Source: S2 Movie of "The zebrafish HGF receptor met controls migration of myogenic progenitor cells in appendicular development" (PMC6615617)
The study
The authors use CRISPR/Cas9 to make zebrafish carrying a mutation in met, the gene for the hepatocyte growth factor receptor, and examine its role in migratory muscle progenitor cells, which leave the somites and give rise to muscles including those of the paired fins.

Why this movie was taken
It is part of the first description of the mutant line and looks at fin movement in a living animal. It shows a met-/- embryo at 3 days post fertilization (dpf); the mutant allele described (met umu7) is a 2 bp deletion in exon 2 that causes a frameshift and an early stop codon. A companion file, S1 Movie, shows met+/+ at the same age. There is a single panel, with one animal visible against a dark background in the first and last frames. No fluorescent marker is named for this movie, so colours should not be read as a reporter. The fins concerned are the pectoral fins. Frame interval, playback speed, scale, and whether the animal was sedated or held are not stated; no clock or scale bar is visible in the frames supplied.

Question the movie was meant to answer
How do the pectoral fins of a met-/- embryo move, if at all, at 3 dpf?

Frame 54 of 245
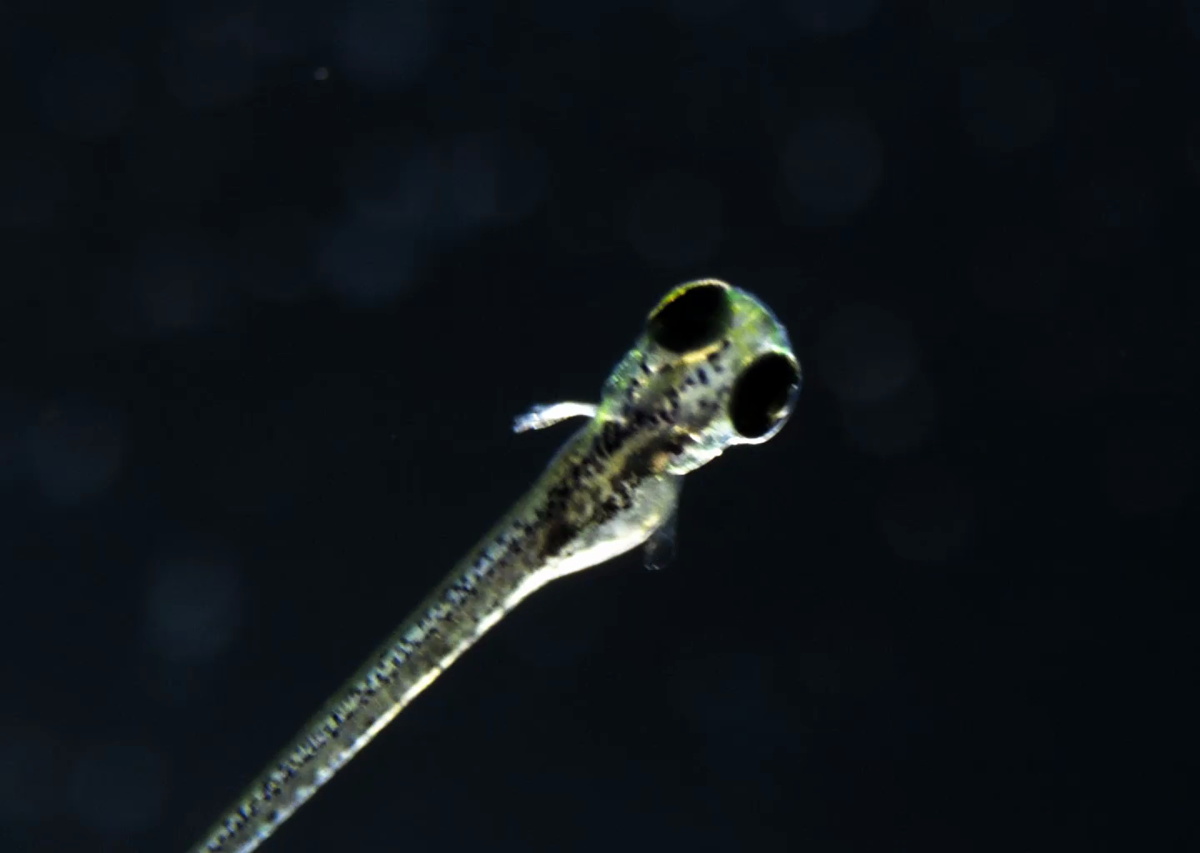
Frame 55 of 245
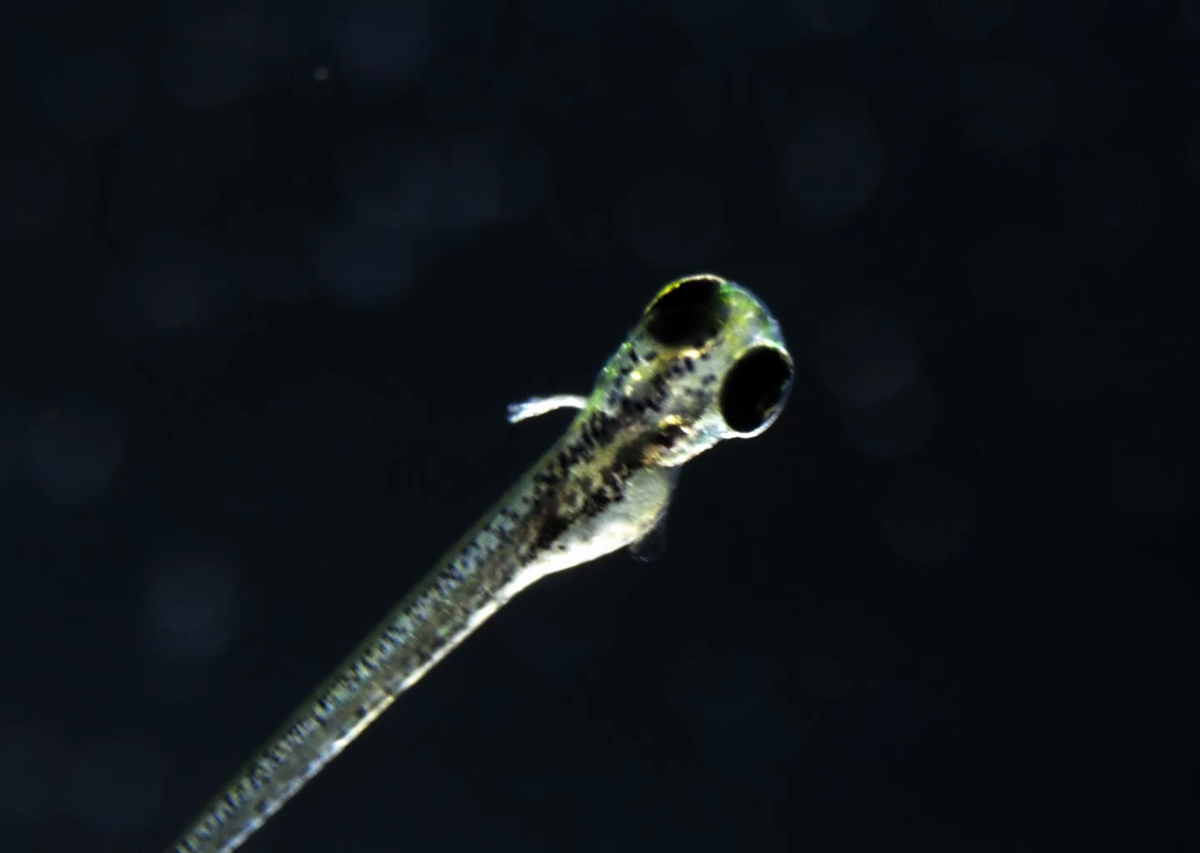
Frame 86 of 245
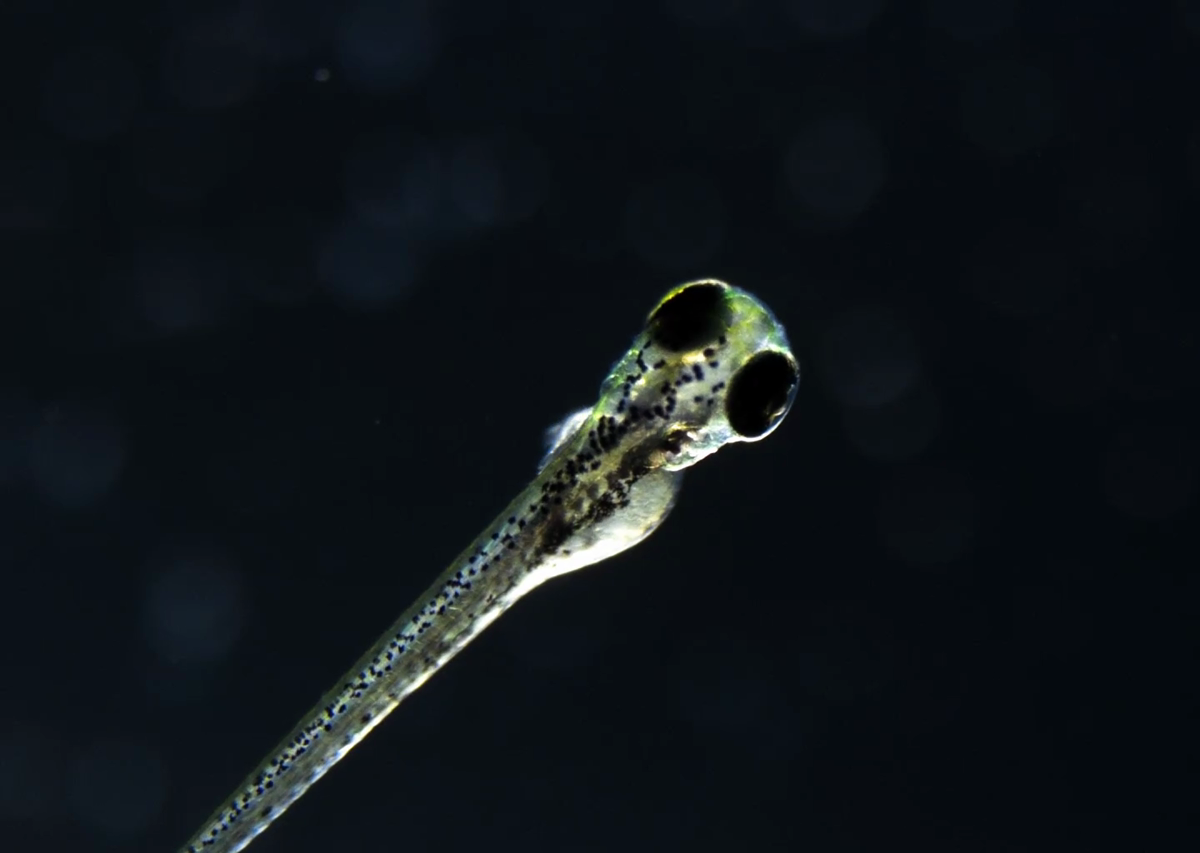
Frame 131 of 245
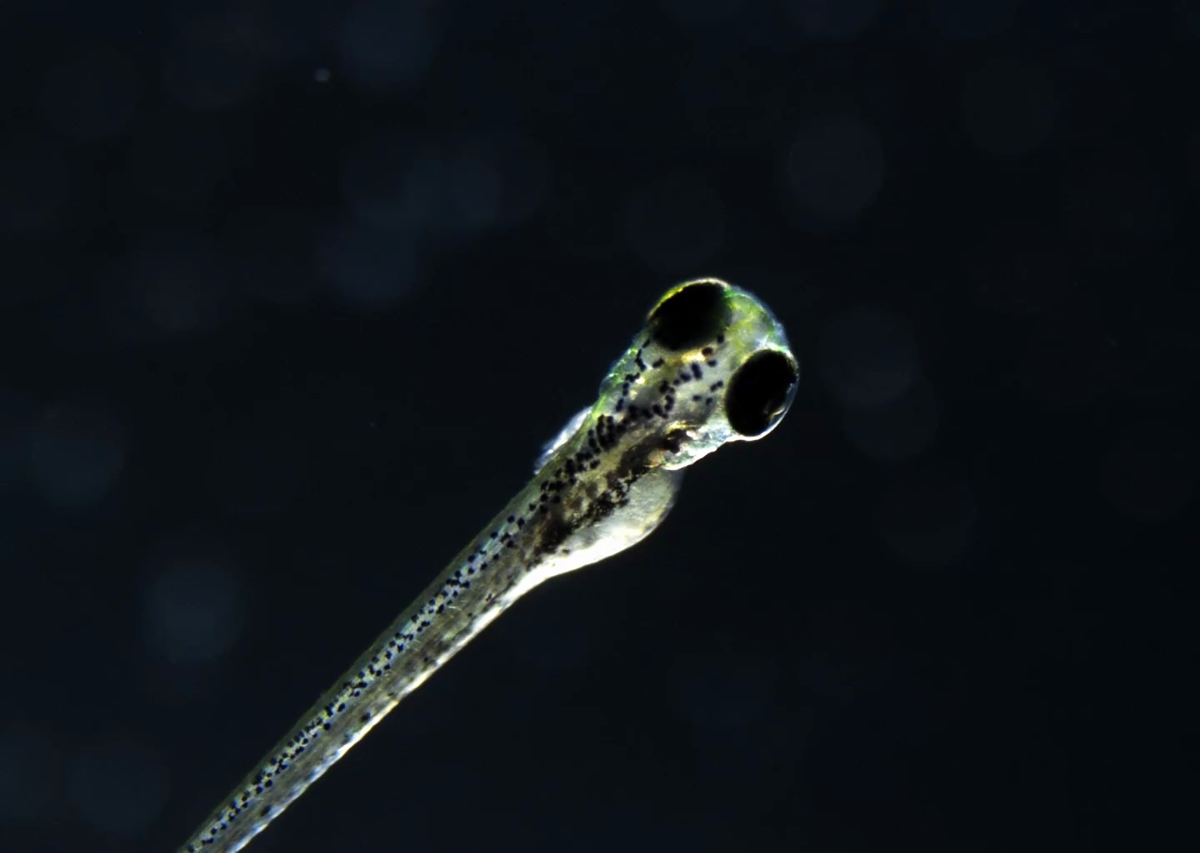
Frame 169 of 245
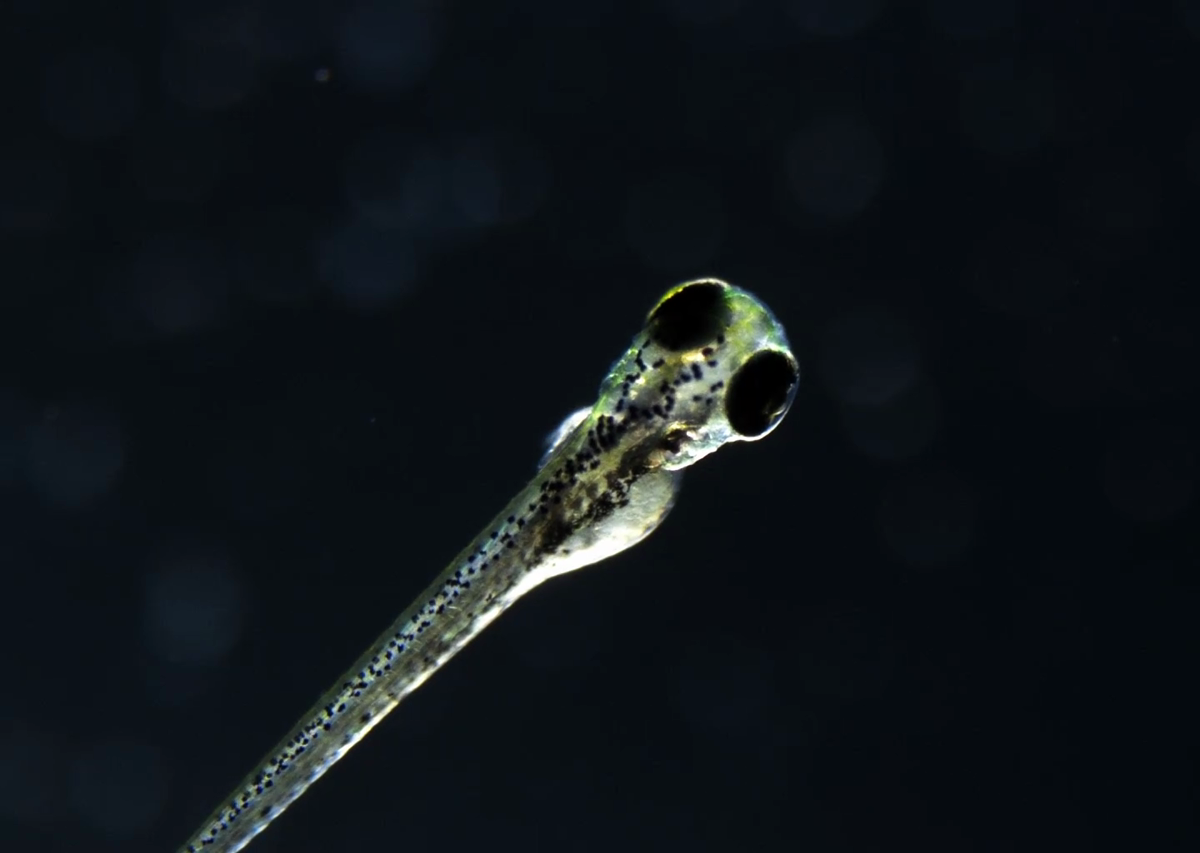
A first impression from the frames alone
Flutter outlasts the disturbance and stops without a visible external trigger, favouring residual fin muscle. Seen: the near fin flutters shallowly about every three frames from about 62 to 195. The body's ringing has nearly died by 80, and the distant particle, probably fixed to the dish, stays still. Flutter size does not fall along with the ringing, and the bout ends over a few frames with no shift of particle or body. Inference: water stirred by the jerks should fade gradually with the ringing, so a long, steady bout with a discrete end looks more like a motor bout. In that case some contractile fin muscle formed without functional zygotic Met, from escaped progenitors, maternal Met or another guidance route. An unseen local current remains possible.

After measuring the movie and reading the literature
Mutant fish fin beats while pinned inward
In the one filmed zebrafish embryo lacking the Met receptor, both front fins fold against the body, the visible one flutters there in a single long bout and then drifts back out, which fits the paper's finding that the muscle pulling the fin inward partly survives while the one pulling it outward is almost missing.

This rests on one bout in one met-/- embryo. The tests that would settle the cause (paralysis, high-speed video, muscle staining of the same fish) cannot be run here.

At the start the near pectoral fin is held out from the body. Between frames 58 and 59 it snaps inward by about 40 degrees; the far fin vanishes against the yolk by frame 60. For roughly 135 frames the near fin stays at the flank while its inner two thirds lift and fall. The bout stops near frame 195, and the fin drifts outward over tens of frames; the far fin is visible again by 204.

The flutter is far above noise. Its amplitude does not decay, while head movement falls about sevenfold. Its apparent rate climbs from 0.275 to 0.376 cycles per frame; the main body peaks lie at 0.14-0.18. When ringing returns at 225-245 the fin, now open, does not flutter. Water or shaking explains this poorly. Yolk-side pixels share the fin's frequency, suggesting a heartbeat, but they follow its rate and lose it when the fin stops. Those pixels were selected for that band, and weaker correlations exist at rest, so I treat them as evidence against a heartbeat rather than proof that the far fin beats.

The single wild-type movie shows rhythmic strokes as wide sweeps, judged by eye.

The source paper supplies a cause. In other mutants at 3 dpf the adductor is present in 20 of 20, with about half the fibres, and the abductor is missing in 80%. An animal that pulls in but barely pushes out should snap in, pulse against the flank and reopen by recoil. That link is inference. One measurement goes against pure recoil: parts of the fin sometimes open faster during flutter than during release, so some abductor fibres may survive.

The first reader was right about the pixels, and residual contractile muscle is likely. But residual muscle is already a counted result of the paper, which also suggests cells migrating without Met. Their maternal Met idea is untested by anything here. What the paper leaves out is the movement itself, given only as 'impaired pectoral fin function'. Active adduction and rhythmic beating are known in normal larvae, and spontaneous beating needs motor nerves. The result is a plausible functional counterpart to Fig 3, of modest novelty.

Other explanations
1. Water stirred by the jerks: about 4%. Predicts decay with ringing; amplitude is flat or rises and the stop is sharp. No tracer beads, so a local current at the skin is not measured. 
2. Stage or body vibration shaking a limp fin: about 3%. Main head peaks 0.14-0.18, fin-head r near zero. For it: the early fin rate is near a small head peak at 0.27, and 0.331 is about twice 0.164; against: the fin drifts to 0.376. 
3. Heartbeat pushing the fin: about 2%. Yolk-side rhythm follows the fin's rate and is lost at 200-245. 
4. Registration, compression or repeated-frame artefact: under 1%. Trunk patch SD 2-7 against fin 33-48 in the bout; no duplicates. 
5. Surviving abductor fibres giving active opening strokes, a variant of the muscle account: about 20%. Fast opening favours it; the paper's abductor is missing in 80%, not all, and its 3 dpf section appears to show a few fibres on that side. 
6. Ordinary active tuck, as in normal fast swimming: may supply the tuck; does not readily account for a long flutter with a nearly still trunk. Not excluded, since only 1 wild-type movie was available.

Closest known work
Nearest: PMC6615617 (source, opened). Same line and age, residual adductor counted; it gives no description of how the fins move. Left as new: the pinned flutter and slow reopening in 1 animal. 
PMC4097112 (opened, passages): normal larval fins beat at about 28-30 Hz in alternating bouts, uncommonly without the body axis, and are held in by active adduction in fast swimming. Same drive and tuck; differs in normal paired muscles and wide strokes. 
PMC3281131 (opened, passages): fins adducted in escapes, alternating in slow swims; no muscle loss. 
PMC10464982 (opened, passages): spontaneous fin beating stops on motor nerve cutting and returns with regrowth; differs in cutting nerves rather than losing one muscle. 
PMC11009301 (word search only): met mutant zebrafish; no match for pectoral fin, fin muscle or swim. 
PMC6004694 (search opening only): HGF/MET in migratory muscle precursors. 
Source ref. 35 (met morpholino) not read.

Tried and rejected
Heartbeat as driver, after finding yolk pixels at the fin frequency: rejected as they lose that rhythm when the fin stops. Direct detection of far-fin beating failed: hidden fin, compression steps in the box trace. Tip angle barely shows the flutter because the tip lies on the flank. Particle tracking failed at the search-box edge. S1 head registration was poor as that fish rolls and sways, so the wild-type comparison is visual, not measured. 'Opening always faster than release' dropped: from matched starts the median is 2.0 near the base against a maximum release of 2.0-2.5 px/frame, 5.5 against 3.5 at 40 px, and 1.5 against 4.0 at 50 px. Absolute beat rate not attempted.

